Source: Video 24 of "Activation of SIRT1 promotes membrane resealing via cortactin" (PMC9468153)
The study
The authors injure the plasma membrane of cultured cells and isolated mouse muscle fibres with a laser, film the response, and test the roles of the deacetylase SIRT1, its activator resveratrol and the actin-binding protein cortactin (CTTN).

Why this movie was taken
It is one of a set comparing COS7 cells that express CTTN-mCherry (red) with GFP alone, SIRT1-GFP, or H355Y-GFP, a SIRT1 mutant lacking deacetylase activity (green). By its number this is the H355Y-GFP condition; no label in the frames confirms it. Green and red are overlaid, so overlap looks yellow. Single confocal view, 100x objective. A 1 x 1 µm area was irradiated at 405 nm in 15 repeats (about 20 s in total). By the general protocol, images are 5 s apart, with about 20 s before injury and 4 min after. There is no printed clock, scale bar or mark of the injured site.

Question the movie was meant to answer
How, if at all, do the CTTN-mCherry and GFP signals at the injured site change over time after laser injury in cells expressing this mutant?

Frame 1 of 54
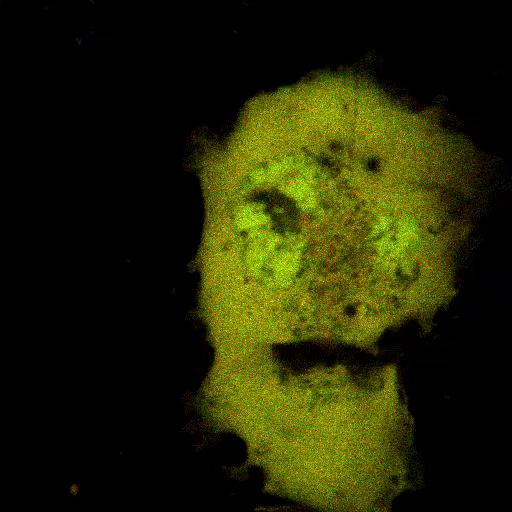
This is a COS7 cell, possibly with a neighbour pressed against it across the dark cleft, co-expressing CTTN-mCherry and, going by the video number, deacetylase-dead H355Y-GFP. A plasma membrane tear lets Ca2+ flood in. In other cells this drives vesicle fusion, recruitment of membrane-binding repair proteins and remodelling of cortical actin, which together reseal the hole within seconds to a minute or so. Cortactin binds and stabilises Arp2/3-branched actin. In other work, acetylation of its actin-binding repeats weakens F-actin binding and SIRT1 can remove those acetyl groups, so the mutant tests whether cortactin's wound response needs that enzyme activity.

At this point the cell appears to be at rest, about 20 s before injury by the protocol. CTTN-mCherry and the GFP fusion both fill the cytoplasm quite evenly, with no focal build-up at the edge that would suggest a wound. The GFP fusion is relatively enriched in irregular central patches, perhaps nuclear or perinuclear; SIRT1 is often nuclear, but no nuclear marker settles this. Small round compartments exclude both proteins and are probably vacuoles or other organelles. Overlap here shows only shared cytoplasm, not binding. The informative change would be local enrichment of either protein above this baseline after irradiation.

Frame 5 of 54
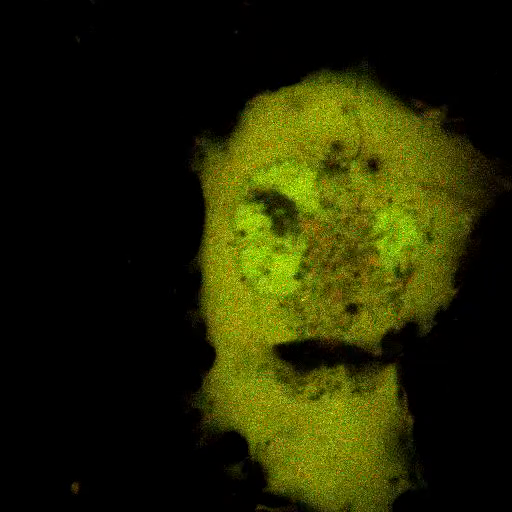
The cell is already changing shape before injury. Over roughly the first 20 s its right-hand corner and the margin above the right end of the cleft extend, or thicken into the plane, and both proteins brighten there together. The lower left margin draws in slightly. This looks like ordinary spreading on one side, although a slight tilt or focus drift could contribute. Neither CTTN-mCherry nor the GFP fusion is selectively enriched at any growing edge. By the protocol, irradiation follows this frame, so these movements cannot be a wound response.

The cytoplasm shows ordinary traffic. Small compartments that exclude both proteins shift around the central region and below the cleft, and a thin excluding strand near the upper margin bends, probably a mitochondrion or another elongated organelle. The central GFP-enriched patches stay in place. The baseline is therefore diffuse cortactin in a cell whose margin is already moving, so later movement of the same margin is not by itself a sign of injury.

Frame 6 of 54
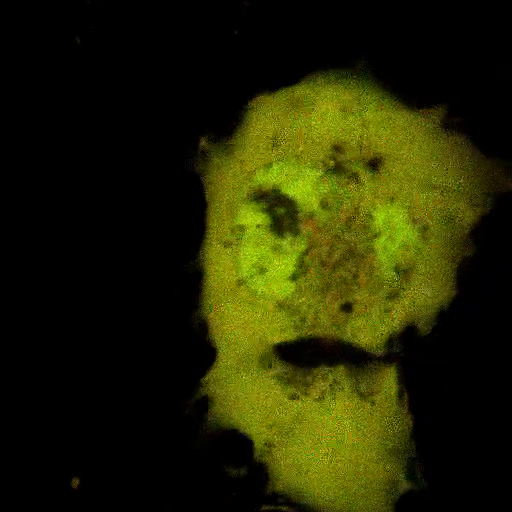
The cell changes more in this one step than in any other, by about as much as in four to six ordinary 5 s intervals. That fits a pause of about 20 s for irradiation, so this is probably the first view after injury. The most conspicuous change is at the right end of the cleft, where the cell pushes a rounded lobe into the notch between it and the part below. Cytoplasm reaches there with both CTTN-mCherry and the presumed H355Y-GFP in their usual proportion, so the lobe is not enriched in cortactin. The right-hand corner extends too and the upper left thins. These margins were already moving before irradiation, so the lobe may be continued spreading; a bulge at a wound is possible but unproven.

The cytoplasm has dimmed in both signals just beyond the blunt end of the cleft. This could be a thinned edge, an organelle moving in, or bleaching by the 405 nm beam. No cortactin focus is visible on the margin yet, which is not evidence of a defect: around large laser wounds in HeLa cells, F-actin takes about 30 s to rise measurably (PMC6636100).

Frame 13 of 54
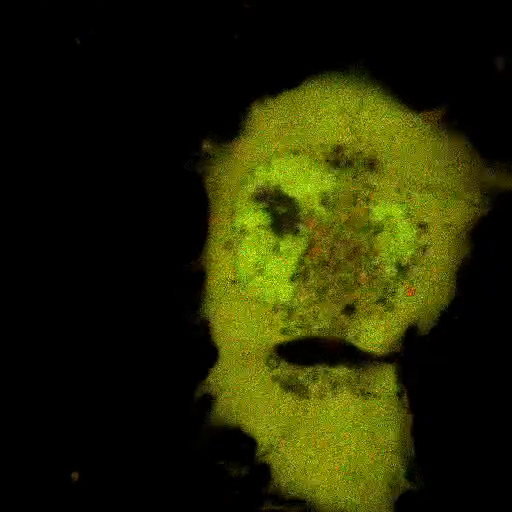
The cell keeps filling the notch at the right end of the cleft. Over about 35 s after irradiation the rounded lobe there reaches the same brightness as the rest of the cytoplasm. CTTN-mCherry and H355Y-GFP rise in step, so cytoplasm is flowing or spreading in without selective cortactin recruitment. No clear cortactin patch has formed elsewhere on the margin. The unmarked injury site means that a weak or out-of-plane response cannot be excluded.

What is new is a small CTTN-mCherry focus in the cytoplasm between the right-hand GFP-rich patch and this growing edge. It is faint at first and brightens in place over the last two or three frames, with no matching H355Y-GFP enrichment. Weaker cortactin-rich specks also persist in the central region. Cortactin assembles with branched actin on endosomes in other cells, so these are probably vesicle-associated, but an early wound response at this focus remains possible.

The dim area beyond the cleft's blunt end now resolves into a small rounded outline, favouring a vacuole or other organelle over membrane withdrawal.

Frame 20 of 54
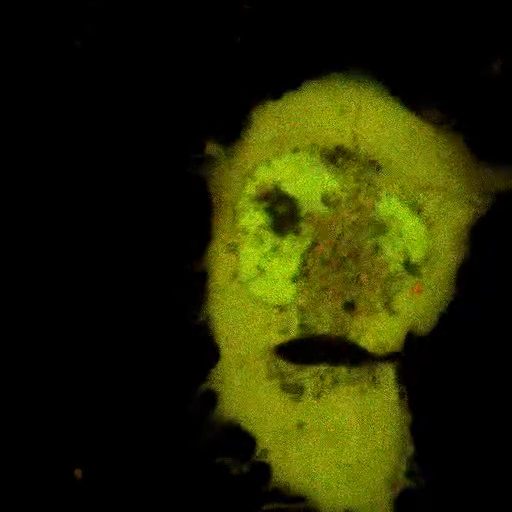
The cell withdraws and thins along the concave left margin beside the left-hand GFP-rich patch, about 70 s after irradiation. Both proteins dim there, but CTTN-mCherry dims less, so this thin rim is about 15–20% richer in cortactin relative to GFP than at the start; other margins of similar brightness do not shift. A cortical protein would stay with the membrane as bulk cytoplasm leaves, so this shows retained cortactin rather than recruitment. Whether the arc is the wounded edge is unknown. The lobe at the right end of the cleft goes on filling, with both proteins in proportion.

The CTTN-mCherry focus beside the right-hand GFP-rich patch persists, but it fluctuates without growing and shifts slightly outward. This favours cortactin on a mobile endosome or another organelle over an expanding wound patch, although an injury there remains possible.

The right-hand patch becomes a sharper crescent displaced toward the nearby cell edge, while the left one becomes fuller and smoother. A modest change in cell shape, organelle movement or focus drift could explain this, so H355Y-GFP redistribution is not established.

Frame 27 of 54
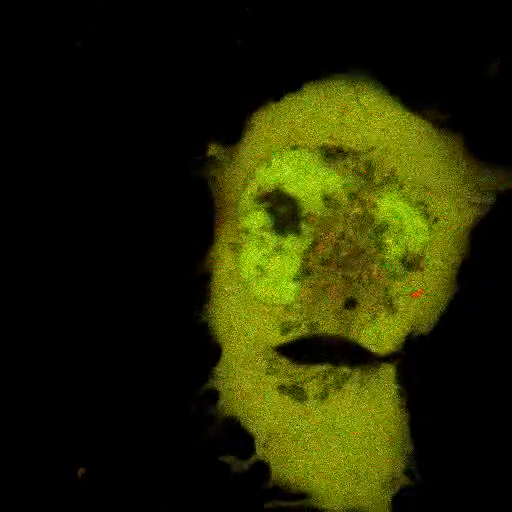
The cell thins further along the concave left margin, about 105 s after irradiation, and the rim left behind is now about a quarter richer in cortactin relative to GFP than at the start. The absolute CTTN-mCherry signal there still falls, so the rim is keeping cortactin while losing cytoplasm rather than gathering more. No compact patch grows at any other visible margin. This fits weak or absent recruitment with the deacetylase-dead mutant, but the stage is still early by one standard: F-actin at large laser wounds in HeLa cells passed its pre-wound level only after about 6 min (PMC6636100).

The CTTN-mCherry focus beside the right-hand GFP-rich patch persists without spreading, fluctuates in brightness and ends as a small, compact, elongated spot that has moved only slightly. That behaviour suits cortactin on an endosome or in a small actin-rich structure better than an expanding wound patch.

Excluding compartments regroup on both sides of the cleft, and one deeper in the lower cytoplasm leaves the plane, consistent with continuing organelle traffic. The right-hand GFP-rich patch broadens but stays close to the position it had reached.

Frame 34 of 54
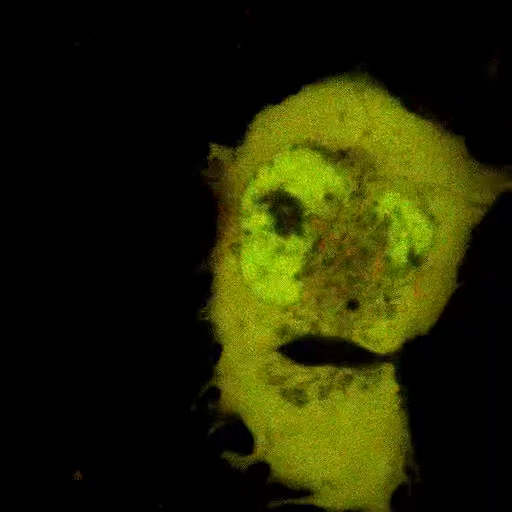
The cell keeps withdrawing cytoplasm from the concave left margin about 140 s after irradiation, leaving a thin rim roughly 30% richer in cortactin relative to GFP than before injury. CTTN-mCherry still falls in absolute terms, so this is not a growing patch, and the presumed H355Y-GFP is even more depleted there. The other margins keep the baseline proportion. Without a marked site this rim cannot be called the wound, nor its behaviour assigned to lost deacetylase activity.

The CTTN-mCherry focus beside the right-hand GFP-rich patch stays compact at first, then fades over the last few frames to a faint trace, without ever spreading or reaching the edge. The cortactin–actin coat on an endosome may have come apart, or the structure may have left the plane. A small wound patch being dismantled would also fade, but the lack of expansion argues against it.

The right-hand patch narrows toward the nearby edge again, and excluding specks appear in the upper cytoplasm. Organelle movement or a slight focus shift could explain both.

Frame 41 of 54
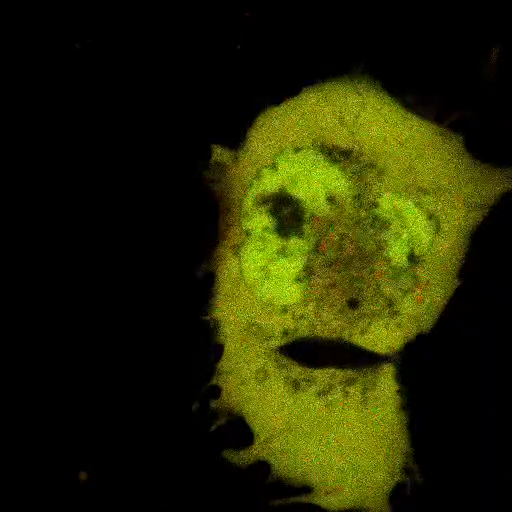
The cell has built no growing cortactin patch on any visible margin about 175 s after irradiation. The concave left margin continues to thin and keeps its relative excess of cortactin, about 30% above its starting proportion, while both signals there go on falling. This again fits a cortical remnant left as cytoplasm withdraws. A slow response cannot be ruled out, and a wound above or below the plane would be missed.

The CTTN-mCherry focus beside the right-hand GFP-rich patch, nearly lost earlier, returns as a few small specks over the last frames, close to its old position. This weakens the earlier suggestion that its coat came apart, and favours a persistent endosome or small actin structure moving in and out of the plane, though reassembly is possible. Central cortactin specks also become somewhat clearer, and a faint GFP-richer haze extends below the right-hand patch, so a slight focus change may contribute to all three.

Below the cleft, excluding compartments disperse and regroup, and a small rounded one appears near its blunt end, consistent with continuing organelle traffic.

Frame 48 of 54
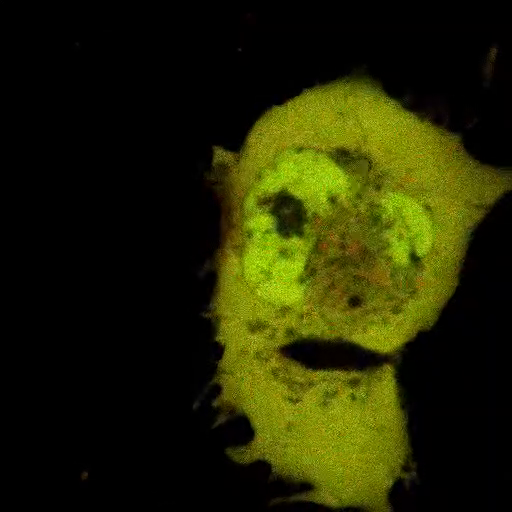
The cell still shows no growing cortactin patch about 210 s after irradiation. The concave left margin has become a thin, dim rim, about 35% richer in cortactin relative to GFP than at the start but holding much less of both proteins, so it retains cortactin rather than recruiting it. The presumed H355Y-GFP gathers nowhere on the margin. None of this shows whether the membrane resealed.

The cortactin specks beside the right-hand GFP-rich patch briefly line up as a short streak, then fade to a faint trace without spreading. Having returned once already, they again suit a mobile endosome or small actin structure better than a wound.

Two cortactin-rich clusters between the GFP-rich patches stay in place throughout. That mottled zone, poorer in GFP, is probably crowded with perinuclear membranes such as Golgi and endosomes, where cortactin is found in other cells.

Excluding compartments gather between the left-hand patch and the cleft, while those below the cleft regroup, so organelle traffic evidently continues.

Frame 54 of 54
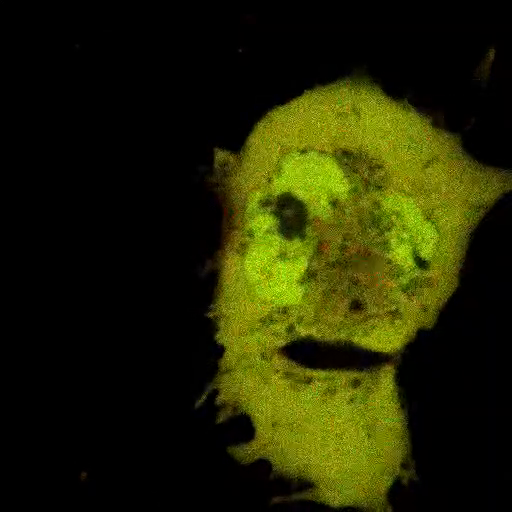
The cell reaches the end of the recording, about 240 s after irradiation, without building a growing cortactin patch on its visible margin. The concave left rim keeps about a third more cortactin relative to GFP than at the start, but its absolute CTTN-mCherry signal is down to roughly a quarter of its pre-injury level. The presumed H355Y-GFP gathers nowhere on the margin. Within this plane, the movie supports weak or absent recruitment with the mutant. It cannot show that lost deacetylase activity is the cause, or whether the membrane resealed, and a wound outside the plane remains possible.

The cytoplasm below the right-hand GFP-rich patch briefly regains a compact CTTN-mCherry focus, which shines for about two frames and is nearly gone by the end. Another short flare without spreading again favours a mobile endosome or small actin structure. One of the two central cortactin clusters also fades, while the one nearer the left-hand patch persists.

Both GFP-rich patches become more ragged, and the excluding compartment at the lower end of the right-hand one becomes more distinct. Organelles pressing in, or slight focus drift, could explain this without H355Y-GFP leaving them.

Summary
A torn plasma membrane lets in Ca2+. In other cells, vesicle fusion, repair proteins and actin remodelling then close it; cortactin stabilises the Arp2/3-branched part of that actin. SIRT1 can deacetylate cortactin and so favour its actin binding, which the H355Y mutant should not do, although HDAC6 is the stronger cortactin deacetylase in vitro (PMC13278358).

This COS7 cell begins with CTTN-mCherry and the presumed H355Y-GFP spread through the cytoplasm and GFP enriched in two central patches. Before injury (frames 1–5, 0–20 s) its right-hand side is already extending. The step to frame 6 holds as much change as four to six ordinary intervals, fitting the irradiation pause. From then to frame 54 (about 240 s after irradiation) the cell fills the notch at the right end of the cleft with both proteins in proportion (mostly frames 6–20), while its concave left margin withdraws and thins. That left rim becomes richer in cortactin relative to GFP, by about 15–20% at frame 20 and 35% by the end, but both signals there fall. A small cortactin focus appears beside the right-hand GFP-rich patch by frame 13, is compact at frame 27, fades around frame 34, returns as specks at frame 41 and flares briefly near the end. It never spreads. Whether the membrane resealed is unknown.

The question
The movie answers this partly. Frames 1–5 set the diffuse baseline, and frames 6–54 show no visible margin where CTTN-mCherry or GFP builds a growing patch. This fits weak or absent recruitment with the mutant. Two local changes need care. The left rim's relative cortactin excess (frames 20–54) comes with falling absolute signal, so it more likely shows cortical cortactin left behind as cytoplasm withdraws. The intermittent focus (frames 13–54) lacks matching GFP and does not expand, so it is more likely an endosome or small actin structure. Either could still mark the wound, since the site is unmarked, no dye reports membrane entry and only one plane is seen. A slower response is also possible: F-actin at large HeLa wounds passed its pre-wound level only after about 6 min (PMC6636100). Comparison with the sister movies does not isolate a mutant defect. In Video 22 a marginal notch deepens abruptly between frames 5 and 6 with no evident cortactin patch, and in Video 23 a thinning margin also becomes richer in cortactin relative to GFP, though a cortactin-only neighbour lies close. Their conditions are not labelled in the frames.

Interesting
1. The cortactin focus fades and reappears near one place. It could be an endosome repeatedly gaining branched actin, or one moving through the plane. I am moderately confident it is not an expanding wound patch. Z-stacks with endosome and Arp2/3 markers, in injured and uninjured cells, would test this.

2. The left margin draws in, leaving thin spikes at its lower part by frame 54, while the right side spreads, fills the notch beside the cleft and becomes smoother. Some of this began before irradiation, so the cell may simply be shifting its mass to one side; Ca2+-driven contraction or a bulge at the wound could add to it. The shape change is clear; its cause is uncertain. Unirradiated controls, a Ca2+ reporter and myosin inhibition would separate these.

3. The left rim keeps cortactin better than the GFP fusion. Cortactin bound to cortical actin would do this whether or not the edge was wounded. A membrane marker, for normalising to membrane rather than cytoplasm, and a marked injury site would tell retention from recruitment.

4. The two GFP-rich patches flank a mottled zone with cortactin specks. They could be two nuclei around a Golgi region, or lobes of one nucleus, and their changing outlines could reflect SIRT1 import or focus drift. My confidence is low. A DNA stain, a Golgi marker and z-stacks would decide.

